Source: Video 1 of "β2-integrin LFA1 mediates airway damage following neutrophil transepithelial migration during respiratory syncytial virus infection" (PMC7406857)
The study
The authors grow primary human nasal airway epithelial cells at an air-liquid interface on the underside of porous membrane inserts for 28 days so that they differentiate, infect them with GFP-tagged RSV or mock-infect them for 24 or 72 h, add human blood neutrophils to the basolateral side, and measure migration, adhesion and the state of the epithelium.

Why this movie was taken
The methods cite it as an example recording of a ciliated area, of the kind used to measure ciliary beat frequency by fast Fourier transformation (ciliaFA software). It is a single greyscale transmitted-light panel with no fluorescent marker, taken on an inverted microscope with a ×20 objective at 37°C and 5% CO2. Stated recording rate is 198 frames per second; the file has 256 frames and no printed clock, and whether every recorded frame was kept is not stated. Scale bar 50 µm; a grey-level bar is at top left. Infection status and whether neutrophils were added are not stated for this clip.

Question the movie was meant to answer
Is there ciliary movement in this field, where, and how fast and regular is it?

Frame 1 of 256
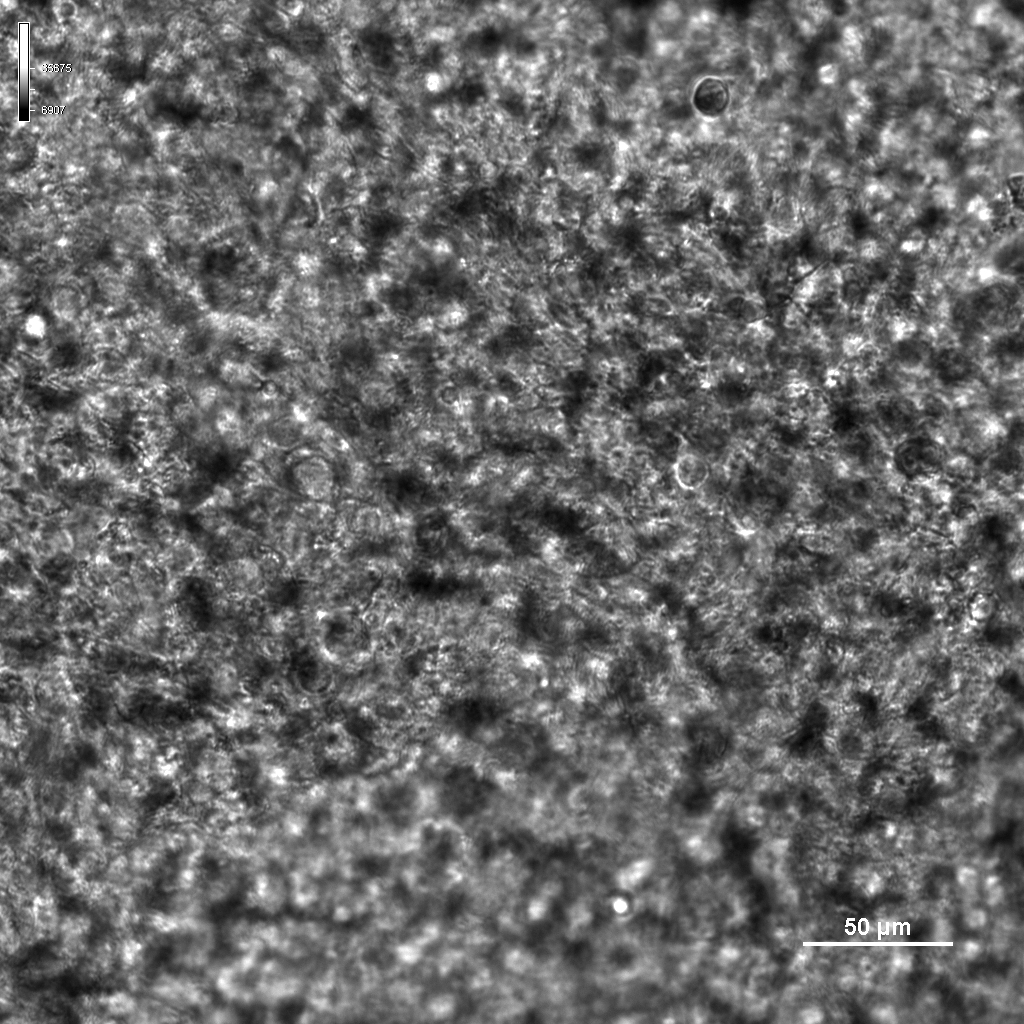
This is a nasal airway epithelium grown from primary human cells, with ciliated cells, mucus-secreting cells and the basal cells that renew them. In this tissue each ciliated cell typically carries a couple of hundred motile cilia, about 6-7 µm long. Dynein motors slide the microtubule doublets of each axoneme, burning ATP to drive a fast power stroke and a slower recovery stroke, and neighbouring cilia coordinate to move mucus. RSV mainly infects ciliated cells. In a closely related nasal culture model, though, infection disturbed the beat pattern and left the mean beat frequency unchanged (PMC7307165), so rate alone would not reveal this clip's unstated infection status.

In this first frame the sheet looks continuous and crowded, with no obvious bare gap. The fine, hair-like streaking between darker patches is probably ciliary tufts, refracting light without any label; toward the lower part it blurs, probably because the epithelium is uneven in height. A few round bodies about 10-12 µm across stand out sharply; they could be shed epithelial cells or neutrophils, and shape alone cannot decide.

One still cannot show beating. Healthy nasal cilia at 37°C beat at roughly 10-15 Hz, so at 198 frames per second a cycle should span about 13-20 frames, and the 1.3 s clip should hold over a dozen beats, if no frames were dropped.

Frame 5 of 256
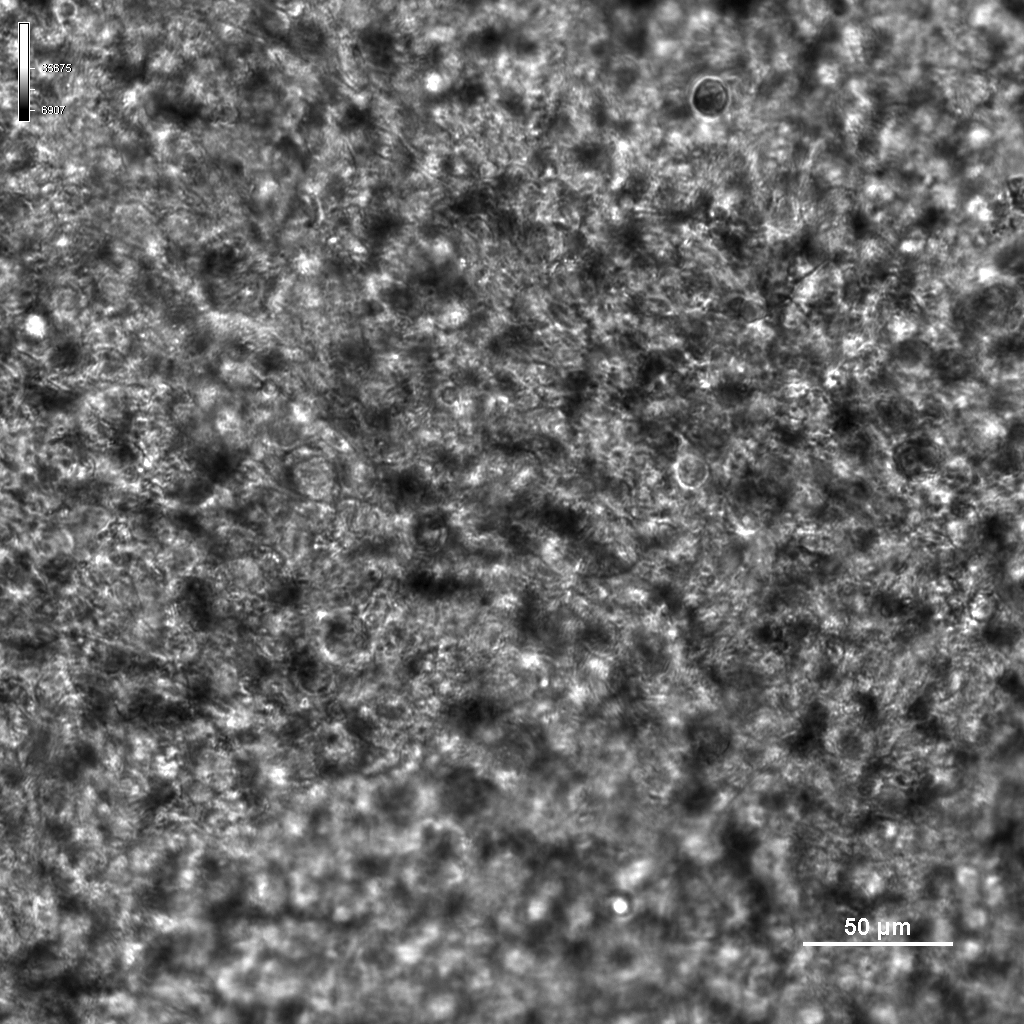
The cilia are probably already part-way through a stroke. Over these four frame steps (about 20 ms at the stated rate), the fine, bright streaks and grains on the epithelial surface rearrange from frame to frame, while the larger cell-sized dark and light patches keep their places. Cell bodies cannot crawl or reshape noticeably that fast, and a shift of the whole insert would carry everything together, so dynein-driven axonemal bending is the likeliest cause. The texture over and around one rounded cell left of centre changes clearly while its outline holds, perhaps because neighbouring cilia sweep across it.

At 10-15 Hz, 20 ms is only a fifth to a third of a cycle. No pattern has yet returned to its start, so neither frequency nor regularity can be read, and fluid-borne debris may contribute to the flicker. The blurred lower area changes little, but defocus could hide beating there. The sharp round bodies stay essentially in place.

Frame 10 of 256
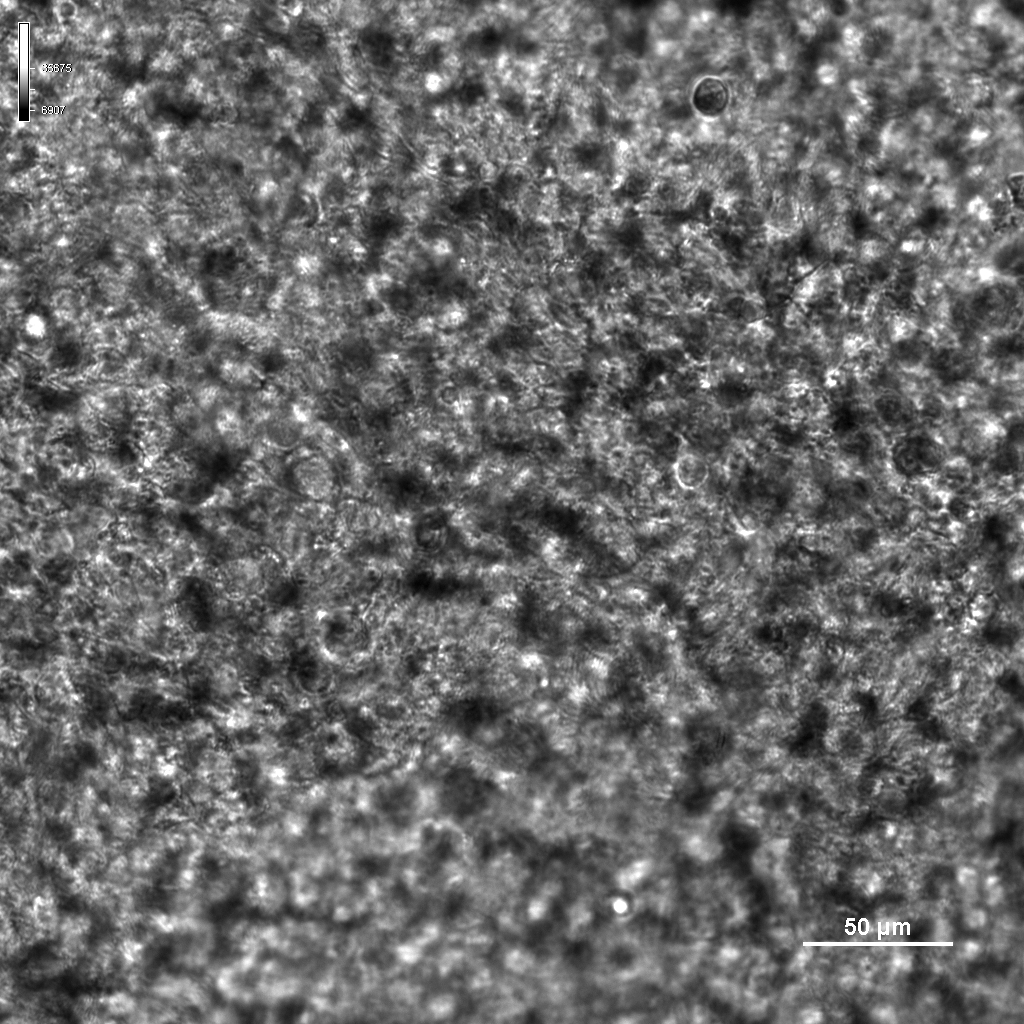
The cilia probably keep bending through this interval. Over about 25 ms at the stated rate, the fine streaks and grains rearrange again, while the cell-scale pattern beneath them holds. The change is patchy: new streaking appears above cells near the left edge, a grainy cluster near the right edge reshapes, and the texture over the rounded cell left of centre shifts inside a stable outline. Such scattered activity would fit many ciliated cells working at different points of their stroke, but I cannot trace a wave passing between neighbours.

About 45 ms have now passed since the start, roughly half to two-thirds of a cycle at 10-15 Hz, so a repeat is not yet expected and rhythm remains unproven. The sharp round bodies stay put. They may be attached or held in mucus, but surface flow of tens of µm per second would carry a free cell only about a micrometre in 25 ms, so this is weak evidence.

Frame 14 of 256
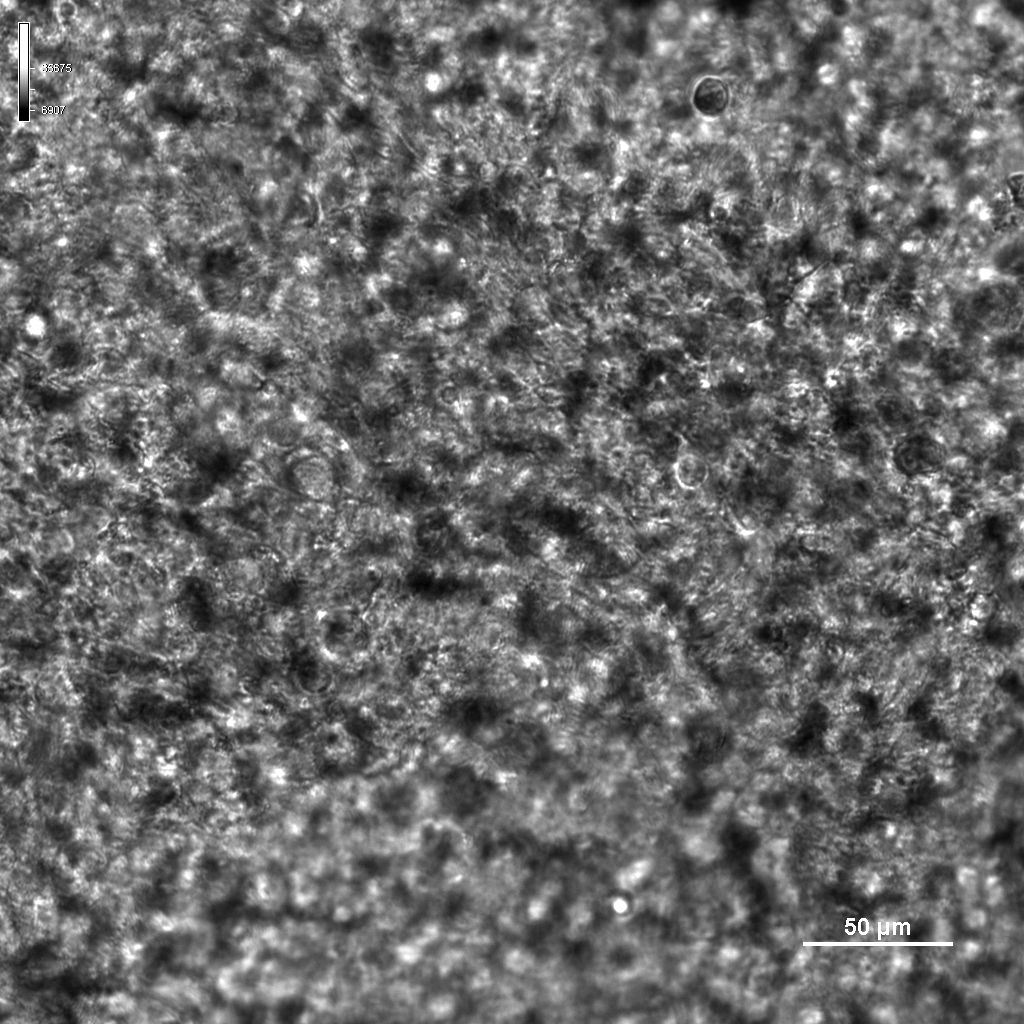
The cilia probably remain under power through these 20 ms, and many now seem to be on the returning half of their cycle. The fine texture had drifted steadily away from its starting pattern until about frame 10; by frame 14 it has begun to resemble frame 1 again, as expected if anchored cilia swing back. At their scale water's viscosity swamps inertia, so a cilium does not coast: if its dyneins stopped, its bend would stop almost at once, leaving only passive pushing by neighbours.

The reshaping is widespread, at least as strong over the left half of the sheet as over the right, and weakest in the blurred lower area. On the right, bright grains rearrange beside the dark-rimmed round cell and the grainy cluster below it takes on a rounder form, while a dark fibre-like line and a round cell with a short tail stay fixed.

About 66 ms have elapsed, roughly two-thirds to one full cycle at 10-15 Hz. The return is still partial, so the rate and regularity stay open.

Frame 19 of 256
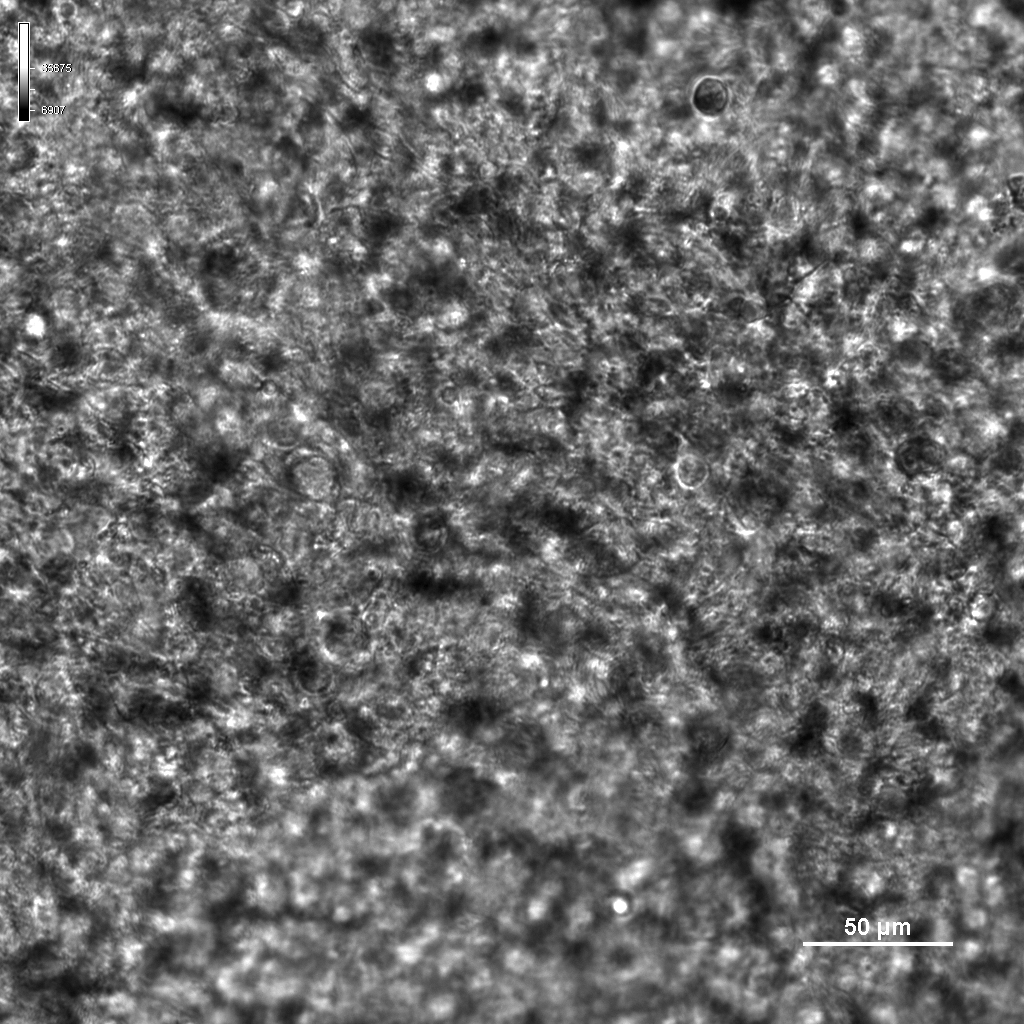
The cilia complete roughly their first beat here. Across the epithelium the fine texture, most unlike its starting pattern around frame 10, comes back closest to it at frames 18-19, so many ciliated cells are returning to their starting posture after 17-18 frames. At the stated rate that is about 85-90 ms, or roughly 11-12 Hz, normal for nasal cilia at 37°C. The match is incomplete, probably because cells differ in rate and not every stroke is identical, and one return cannot yet show regularity.

Locally, fine lines reappear across the rounded cell left of centre while the surrounding ring hardly alters. Beneath it, short parallel stripes roughly 4 µm apart stay in fixed places and change only slightly. Most of that pattern is therefore probably a stationary surface or optical feature, with cilia modulating its brightness, rather than a row of cilia made visible. On the right, bright grains fade and regroup, while the tailed cell and the dark-rimmed round body hold their places.

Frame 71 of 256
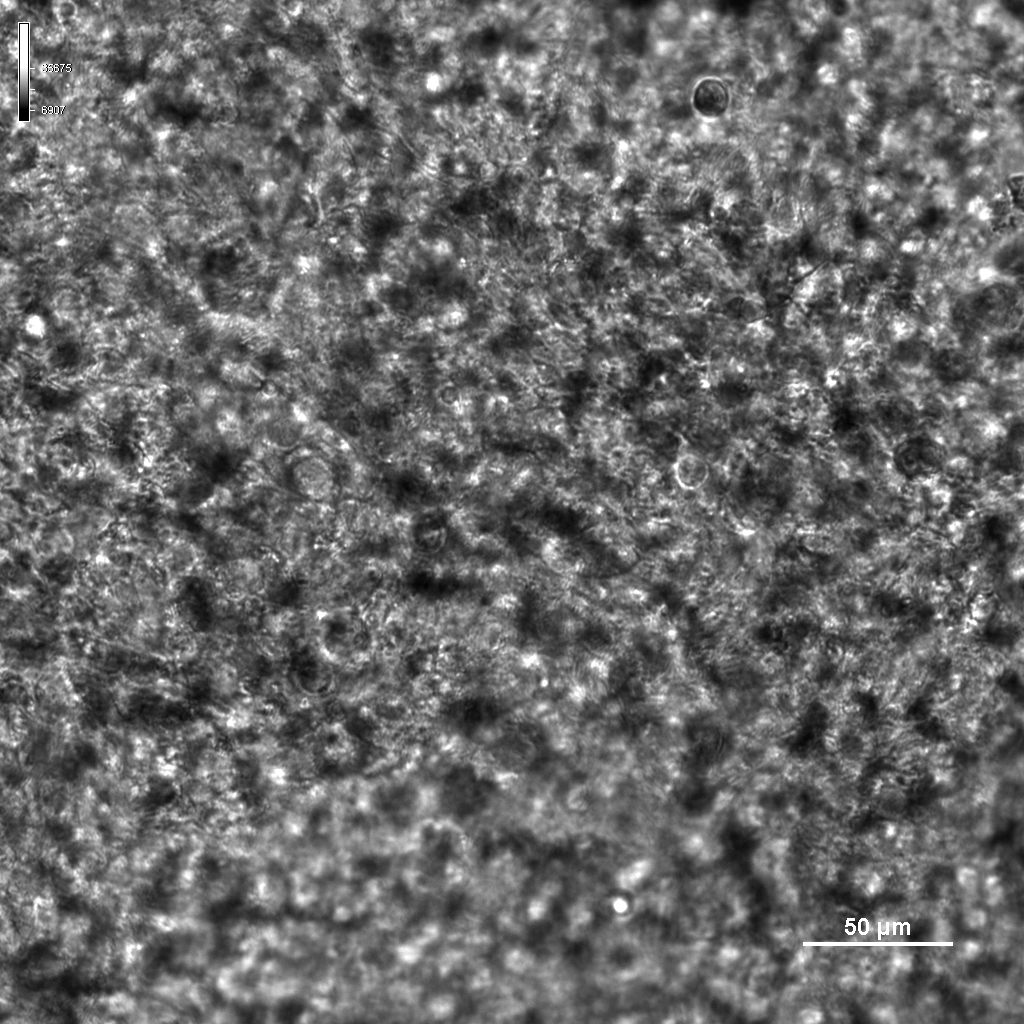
The cilia keep beating steadily through this interval of about 260 ms, long enough for roughly three strokes. In the most active patch, beside and below the dark-rimmed round cell near the right edge, grains gather, scatter and regroup in place. Their arrangement partly returns about every 18 frames and is most unlike itself at half that spacing. Anchored cilia bending back and forth would do this, whereas drifting debris should move on. The spacing gives about 11 Hz, normal for nasal cilia. The dark-rimmed body itself rocks by about 0.3 µm at the same pace, probably because beating cilia push it or bend the light at its edge.

The epithelium is otherwise unchanged: cell-scale patches persist and no gap opens. The tailed cell stays within about 0.1 µm and the round cell near the top wanders by less than half a micrometre. Surface flow of tens of µm per second should now have carried a free cell several micrometres, so they are probably attached, held in mucus or outside the flow, unless transport here is weak.

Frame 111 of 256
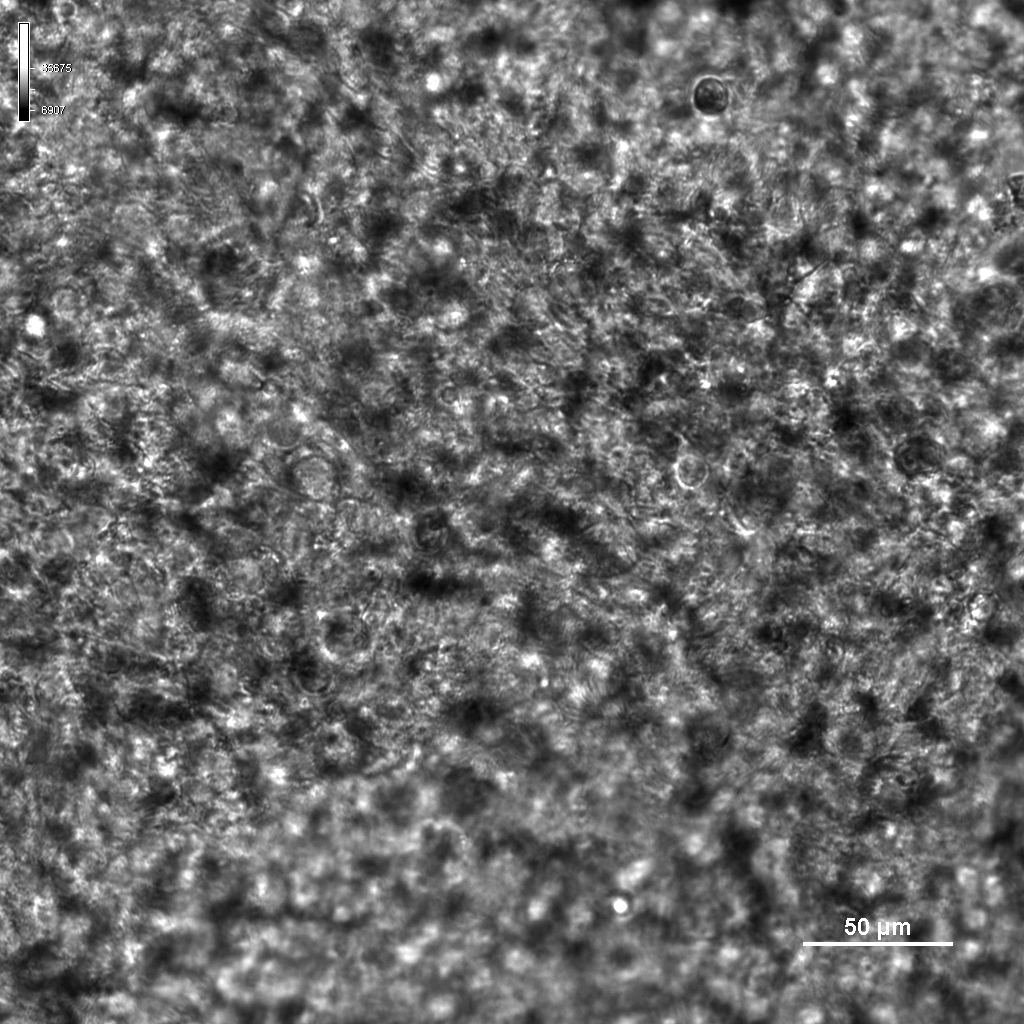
The cilia beat on without a change of state over these 200 ms or so, about two strokes at the 11 Hz seen earlier. Activity is not confined to the upper right: cells across the left and centre carry equally strong shifting grains and streaks, as expected if anchored tufts repeat their strokes in place. The blurred lower area is mostly quiet, but scattered patches within it also flicker at beat frequency, so some ciliated cells there are beating, and defocus probably hides others. Just below the tailed cell, oblique streaks running toward a bright point sharpen again over roughly the last 35 ms, as they have done several times already at uneven intervals. A tuft swinging into profile could explain that, with overlapping strokes making it irregular.

The cell-scale mosaic persists, with no gap or detachment. The tailed cell still has not travelled after about 0.56 s, when flow of tens of µm per second would have carried it several micrometres or more, so attachment or trapping in mucus is more likely, though weak transport remains possible.

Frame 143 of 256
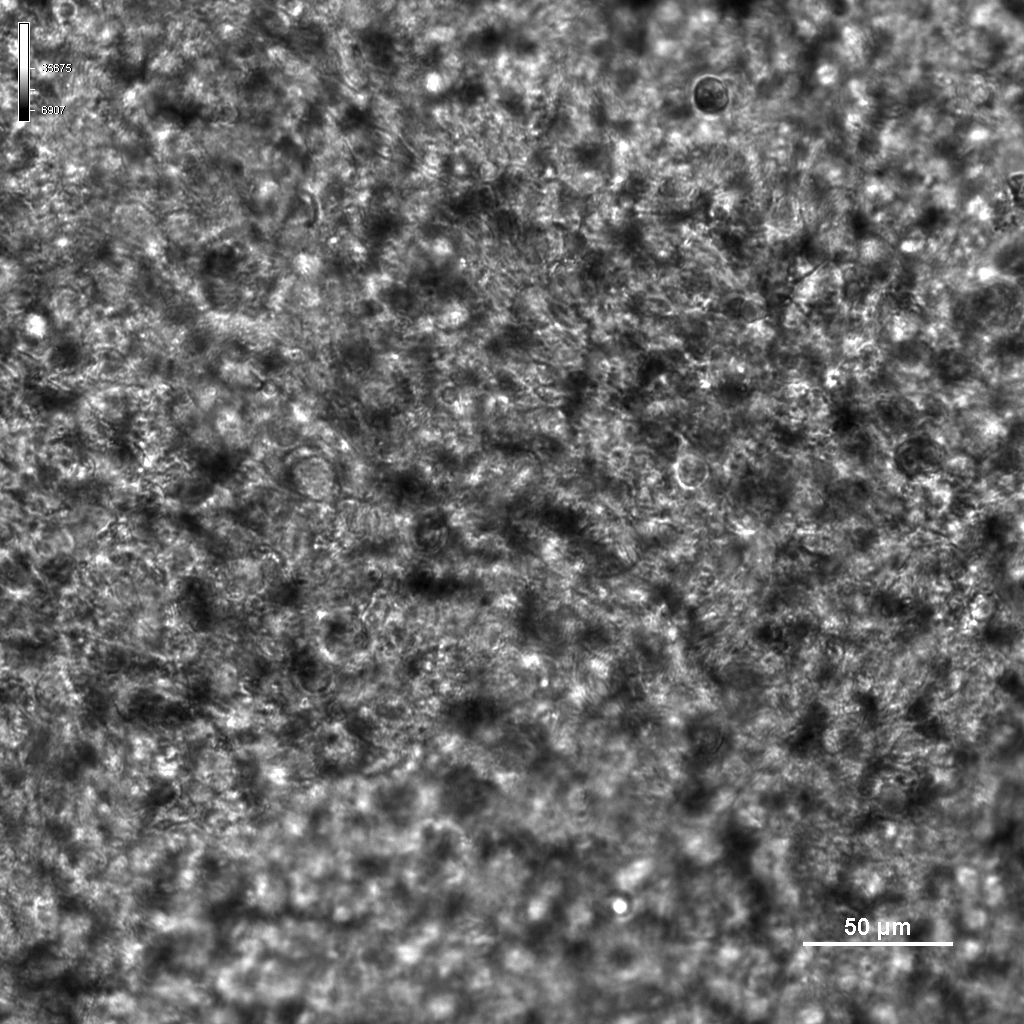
The cilia keep beating in the same steady state through these 160 ms or so, just under two strokes at about 11 Hz. The active cells are the same ones on both sides of the sheet, and grains beside the dark-rimmed round cell again break up and regroup in place, partly matching their arrangement one beat earlier, with no sign of activity spreading or stopping.

The oblique streaks below the tailed cell soften within a few frames, sharpen again around frame 125 and soften once more by frame 143, while the bright point at their end remains. Such repeated reversal suits a tuft swinging in and out of profile better than a lasting change in cell shape, although its spacing is uneven.

Under the rounded cell left of centre, the short parallel stripes stay where they were near the start and vary only slightly in contrast. That persistence fits a fixed surface or optical pattern with cilia rippling over it better than rows of cilia appearing and vanishing.

The cell mosaic and sharp round bodies hold their places, so I see no tissue-level change.

